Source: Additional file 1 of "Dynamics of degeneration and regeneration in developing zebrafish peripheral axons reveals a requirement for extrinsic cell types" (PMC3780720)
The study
The authors use a two-photon laser to cut axons of the posterior lateral line nerve, a superficial sensory nerve of the trunk and tail, in living, anaesthetised zebrafish larvae. They film the axons afterwards and test whether Schwann cells, leukocytes and target hair cells affect axon degeneration and regeneration.

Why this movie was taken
It is part of the basic description of cut axons, with no cell-removal treatment mentioned. Embryos were injected with HuC::GFP DNA, so GFP labels scattered single neurons (shown in grey). One labelled lateral line neuron, a bipolar cell with a central and a peripheral projection, was cut at 3 days postfertilization (about 78 h). Single panel; 20x objective; each frame is a projection of a confocal stack (about 15 planes, 3 µm apart). The caption gives one stack every 20 min for 12 h after the cut, but the file has 23 frames, so the exact span is unsure. No clock or scale bar is visible in the two frames seen.

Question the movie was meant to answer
What happens over time to the parts of a single axon on each side of a laser cut?

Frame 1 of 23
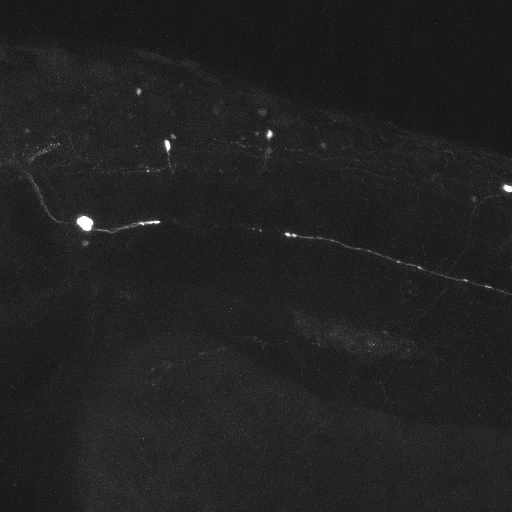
A single bipolar sensory neuron of the posterior lateral line has just lost the continuity of its peripheral axon, leaving two physically separate parts. Its GFP-filled cell body lies in the ganglion behind the ear. The central projection runs from it to the hindbrain, where lateral line afferents deliver hair-cell signals; the peripheral axon normally runs tailward under the skin to the neuromasts, whose hair cells detect water movement. A second, much fainter GFP-positive cell body sits just ventral to it, with no visible process; it may be another ganglion neuron, so a second, dimly labelled axon cannot be excluded.

The proximal stump remains attached to the soma, which makes nearly all the axon's protein and ships it outward along microtubules. It ends abruptly in a bright, thickened tip, probably swollen where cytoplasm and transported cargo collect behind a resealed membrane. Across a long gap with only faint GFP specks, perhaps axon remnants, the distal segment begins with bright beads and continues tailward as an unbroken fibre. Its few small varicosities may be normal, so GFP shows no general fragmentation yet.

In other cut axons, the isolated segment stays intact for a lag, then breaks up through the SARM1-driven NAD⁺ loss of Wallerian degeneration, while the stump can regrow. The movie tests both fates within one cell. The intact central arm and the uncut labelled neurons nearby, probably in the hindbrain and spinal cord, offer comparisons.

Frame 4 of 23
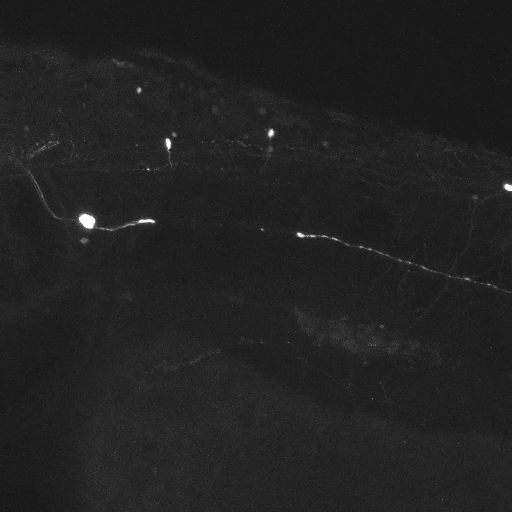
Both cut ends are dying back a short way from the injury, so the gap widens although neither part has broken up. The proximal stump shortens toward the soma by about half a cell-body width, and the distal end withdraws tailward slightly more, mostly early in the interval and then slowing. This local trimming probably follows calcium entry through the torn membrane: in other cut axons, calcium activates calpains that dismantle the cytoskeleton until the membrane reseals. Elastic recoil could contribute to the fast start.

The distal end's separate beads have become one compact bulb, and the specks in the gap have dwindled to one, fitting loss of axon remnants by GFP leakage or uptake by unlabelled phagocytes.

The isolated fibre looks more finely varicose but remains continuous. This may be early swelling, yet the segment still appears to be in its lag phase. The stump has not sprouted, and the central arm persists.

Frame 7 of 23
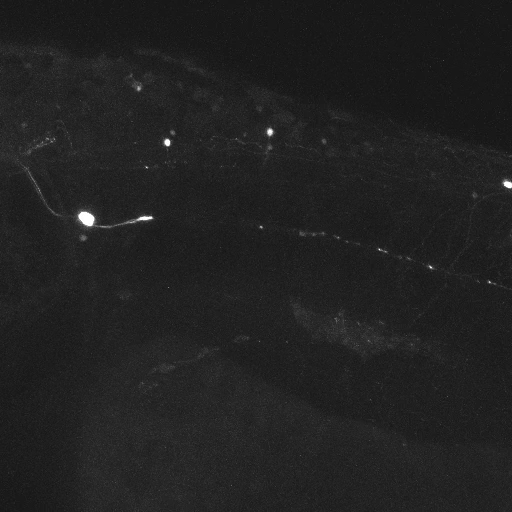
The isolated distal axon has left its lag phase and is fragmenting, as expected of Wallerian degeneration. It first becomes beaded along its visible length, then gaps open between the beads, and now mostly dim pieces and a few bright spheroids mark its old path. Break-up begins farthest from the injury and moves back toward the cut: in the first interval gaps already occupy about half of the most tailward visible stretch but almost none of the stretch beside the cut, whose bulb stays bright and then loses about two-thirds of its GFP within one interval. Another single-axon film of this study shows the same distal-to-proximal order. This argues against a break-up wave spreading from the injury. In mouse nerves the direction of the wave depends on the lesion type (PMC549193), so what sets it here is open; the far end may run short of survival factors first. The break-up itself probably uses the SARM1 programme: in this same nerve, fragmentation coincides with a late calcium rise that Sarm1 mutants lack (PMC6992705). The fading suggests GFP leaking through ruptured membrane, though engulfment by unlabelled phagocytes could contribute.

The stump, still supplied by its soma, keeps its swollen tip and neither retracts further nor sprouts; the central arm persists.

One uncut central neuron rounds up and its process fades. It may be sick, or partly out of the imaged depth, so it is a poor control.

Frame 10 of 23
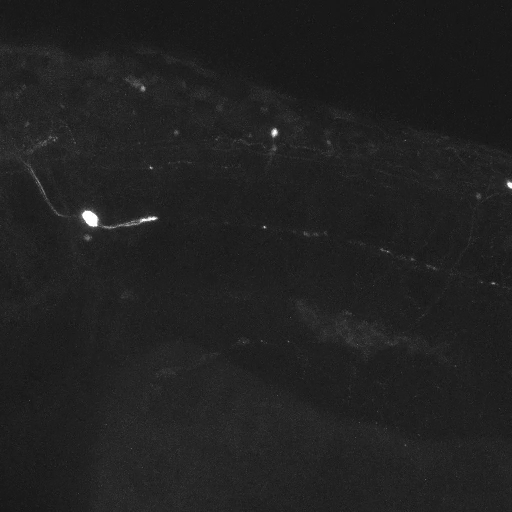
The severed axon has moved from fragmentation to slow debris loss. Its brightest spheroids dim and shrink over the interval, but the remnants stay strung along the old nerve path, so clearance is incomplete. Schwann cells or leukocytes, both unlabelled here, are probably engulfing them, with acidic phagosomes quenching the GFP; continued leakage would look similar. The central arm stays visible, so bleaching alone is unlikely to explain the loss.

The stump is remodelling without yet gaining ground. Its swollen tip becomes less compact as the shaft behind it brightens and appears as two parallel strands, while the tip stays at the same distance from the soma. Cargo may be redistributing backward, or a sprout may be growing back along the shaft; continued forward growth would mark true regeneration.

The rounded uncut central neuron disappears abruptly midway, while a faint cell beside it remains visible. This favours death over the focal shift considered earlier, though the cause is unknown.

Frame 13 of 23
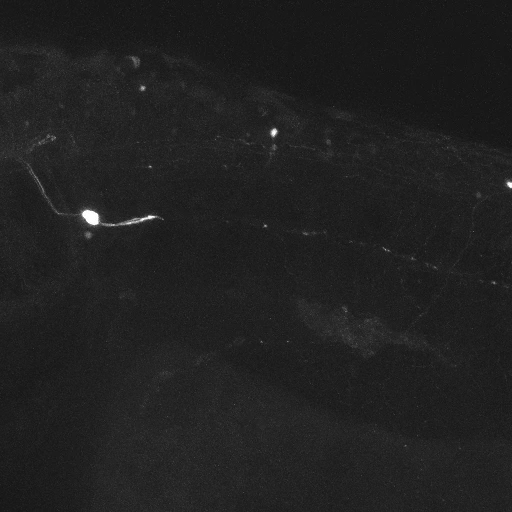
The injured neuron has begun exploratory outgrowth, and its swollen tip deflates just before it. In the one frame before anything emerges, the blunt tip loses at least a quarter of its GFP while the shaft behind it goes on brightening, so stored cytoplasm is probably being drawn back into the shaft. The stump then sends a thin process beyond the tip toward the tail, reaching about two-thirds of a cell-body length, then partly withdraws and bends, leaving a small net gain. This stop-start behaviour suggests a growth cone, with actin probing ahead and microtubules following only where an extension holds. It is not yet sustained regeneration.

The shaft's paired strands persist, but the uncut central arm also looks double. That weakens my suggestion of a sprout growing back; parallel labelled neurites are another possibility.

The distal fragments dim only slightly and remain along the old nerve path, so outgrowth begins before debris clearance finishes, and the process has not reached them.

Near the dorsal hindbrain, a faint cell moves and repeatedly changes shape. It may be a macrophage or microglial cell carrying engulfed GFP, but it does not contact the axon debris.

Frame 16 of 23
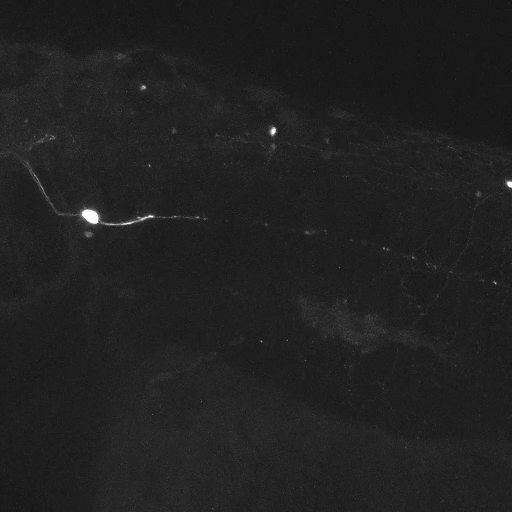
The neuron has switched from stop-start probing to sustained regeneration. After one nearly stationary interval, its axon advances more than one cell-body length in each of the next two, with no net withdrawal. The new process runs tailward, almost straight toward the debris of its lost segment. It probably follows Schwann cells or matrix along the old nerve path, though neither is labelled. Microtubules have presumably entered the extension and stabilised it, and small bright varicosities along it may be transported cargo.

As the axon lengthens, the second strand beside the stump shrinks to a short spur. This revives the backward-growing sprout as an explanation, now apparently retracting, and weakens that of a separate neurite; material may be redirected into the successful branch.

The remnant nearest the cut fades before the axon reaches it, while other fragments persist, so neither complete clearance nor fusion with the old segment is needed for this growth. The roaming dorsal cell flattens and fades without approaching the debris.

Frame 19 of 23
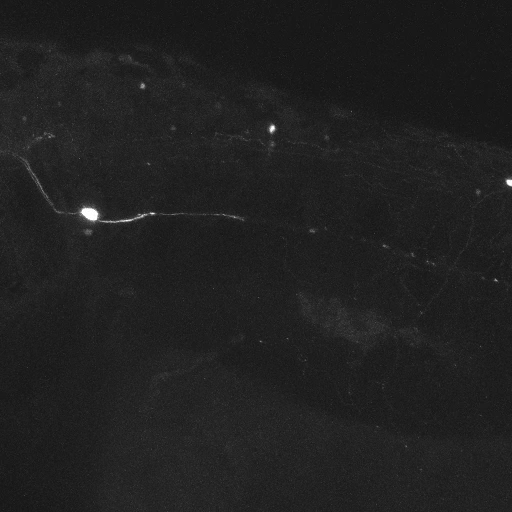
The regenerating axon keeps elongating and begins to turn along the course of its lost segment. It gains about one cell-body length in each of the first two intervals, then only about a third in the last, with no withdrawal. As it advances, its end thickens and bends ventrally, as the trail of old fragments does. This supports guidance by something left along the nerve path, probably Schwann cells or their matrix. The axon has not touched the remaining debris, so direct contact with it cannot explain the turn. The slowing may be a growth cone pausing as it steers, while microtubules realign behind it.

The new shaft becomes smoother and more continuous, fitting its consolidation into a stable axon; the short spur at the old stump persists but does not grow.

The small remnant that was already fading in the gap is now gone, while the axon tip was still more than two cell-body lengths short of it. The next one, which had stretched along the path as a pair of blobs, draws together into a single compact spheroid and shifts slightly tailward without losing GFP. That could be rounding of a membrane-bound fragment or handling by an unlabelled phagocyte. Farther fragments change little, so clearance is now slow and remains patchy.

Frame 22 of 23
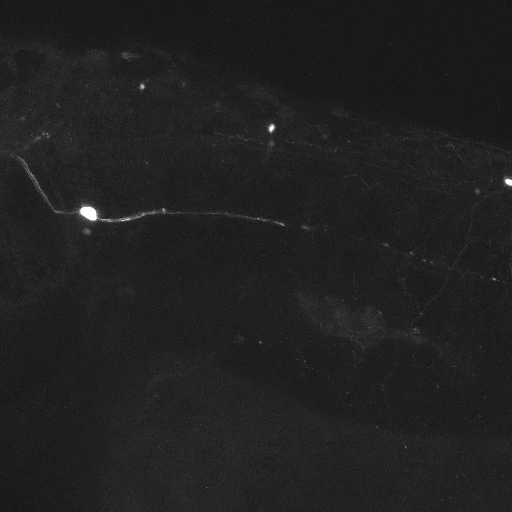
The neuron is sustaining regeneration after what now looks like a brief pause. Its leading axon gains about two-thirds of a cell-body length in the first interval, then nearly a full length in each of the next two, without retracting. It keeps bending ventrally along the former nerve course, strengthening the case for a surviving Schwann-cell or matrix track. Its tip stays slender, as fits a growth cone following a defined path while microtubules and membrane are delivered behind it.

The thick stretch of the old stump now also extends past its former end, by about two-thirds of a cell-body length, and finishes in a small bright knob beside the new shaft. This may be a second branch growing along the first, or a separate labelled axon that started later; in this nerve, several cut axons compete to cross the gap and the lead changes hands (PMC4214607). It is not the earlier spur, which lay well over one cell-body length nearer the soma and has now faded, as a retracting branch would.

The nearest remnant loosens again from a compact spheroid into a short streak and shifts about a third of a cell-body length back toward the approaching axon, with its GFP nearly unchanged. A phagocyte, a Schwann-cell process or tissue movement might have displaced it; it still lies roughly one cell-body length ahead of the tip. More tailward debris persists, so regrowth is still overlapping with clearance, without visible reconnection.

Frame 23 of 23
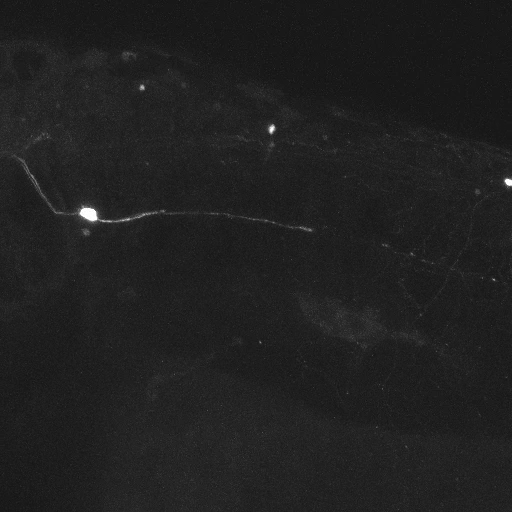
The regenerating axon has reached the nearest remnant of its lost segment. Its visible end moves tailward by about one and a half cell-body lengths or slightly more, and its thickened tip now occupies the remnant's former place. The fibre is continuous across the former gap, so about one cell-body length is certain new growth. GFP at the remnant's place is about three times what the remnant alone gave, so the axon itself has probably grown over or beside it, faster than in recent intervals. The growth cone may have passed alongside the fragment, pushed it aside, or merged with it; GFP in both cannot distinguish these. Reconnection to a working distal axon is unlikely, because about four cell-body lengths ahead only broken, beaded debris marks the nerve path.

The knob on the new shaft flattens without advancing, so a second growing branch gains no support. The debris farther tailward is essentially unchanged, so no further clearance shows in this interval.

By the end, the soma-connected part has regrown along the old route while its isolated partner has fragmented, with clearance still unfinished. Neuromast reinnervation is not shown.

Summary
A lateral line sensory neuron supplies its peripheral axon from the soma, so a cut leaves one supported part and one isolated part. Times run from the first frame, not from the cut, and assume 20 min intervals; if the 23 frames span 12 h, times in brackets apply. In the first hour (1.6 h), both cut ends died back slightly, probably through calcium-driven trimming before resealing. The isolated distal axon stayed continuous through this lag, then beaded and fragmented by about 2 h (3.3 h), starting tailward and ending beside the cut. This fits Wallerian degeneration, which in this same nerve depends on Sarm1 (PMC6992705). Its debris lost most of its GFP within about the next hour (1.6 h), then changed slowly and was not fully cleared.

The stump stayed swollen and stationary; its tip then deflated, and it sent out a probing process by about 3.7 h (6 h), which partly withdrew. By 5 h (8.2 h) it was elongating steadily, then curved ventrally along the old nerve path, probably guided by unlabelled Schwann cells or matrix. By 7.3 h (12 h) it had crossed the original gap and reached the nearest remnant's position. The central projection persisted throughout.

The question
The movie answers this clearly for the imaged region: the distal part degenerates while the proximal part survives and regrows. Frame 1 shows the separation, frame 4 the dieback with both parts still continuous, and frames 5–7 the distal fragmentation. Frame 12 shows the stump's first process, frames 15–22 sustained elongation, and frame 23 the axon at the nearest remnant's former place, with broken debris ahead. New growth thus replaces the lost axon, with no visible rejoining to an intact distal segment. The answer is partial on mechanism, final clearance and hair-cell reinnervation, because other cells are unlabelled and filming ends first. One cut neuron cannot show variability.

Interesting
1. The visible tailward stretch broke up before the end beside the cut, and another single-axon film of this study shows the same distal-to-proximal order. Vulnerability may vary along the axon, or the cut end may be locally protected. Confidence is high for the order, low for the cause; in mouse nerves the direction depends on lesion type (PMC549193). Fast imaging of many axons with calcium or NAD⁺ sensors, cut at different distances from the target, would test this.

2. The stump waited, its tip deflated, it probed and partly withdrew, then it switched to persistent growth while debris remained. Microtubule entry may set this switch. Complete clearance was not required, as also found in Sarm1 mutants, whose axons regrow past uncleared segments (PMC6992705). Confidence is high for the sequence, low for the mechanism. Imaging EB3 comets and actin together, then locally disrupting microtubules, would test it.

3. The stump and central arm both looked double, and a second, faint GFP-positive cell body lay beside the bright one. One strand shrank to a spur and vanished, while a separate end later crept past the old stump as a small knob, then stalled. A second labelled neuron, or a branch fasciculating with the first, is possible; the former would undermine the single-axon reading. Confidence is low because these are projections. Higher-resolution stacks, multicolour labelling or photoconversion of one soma would distinguish them.

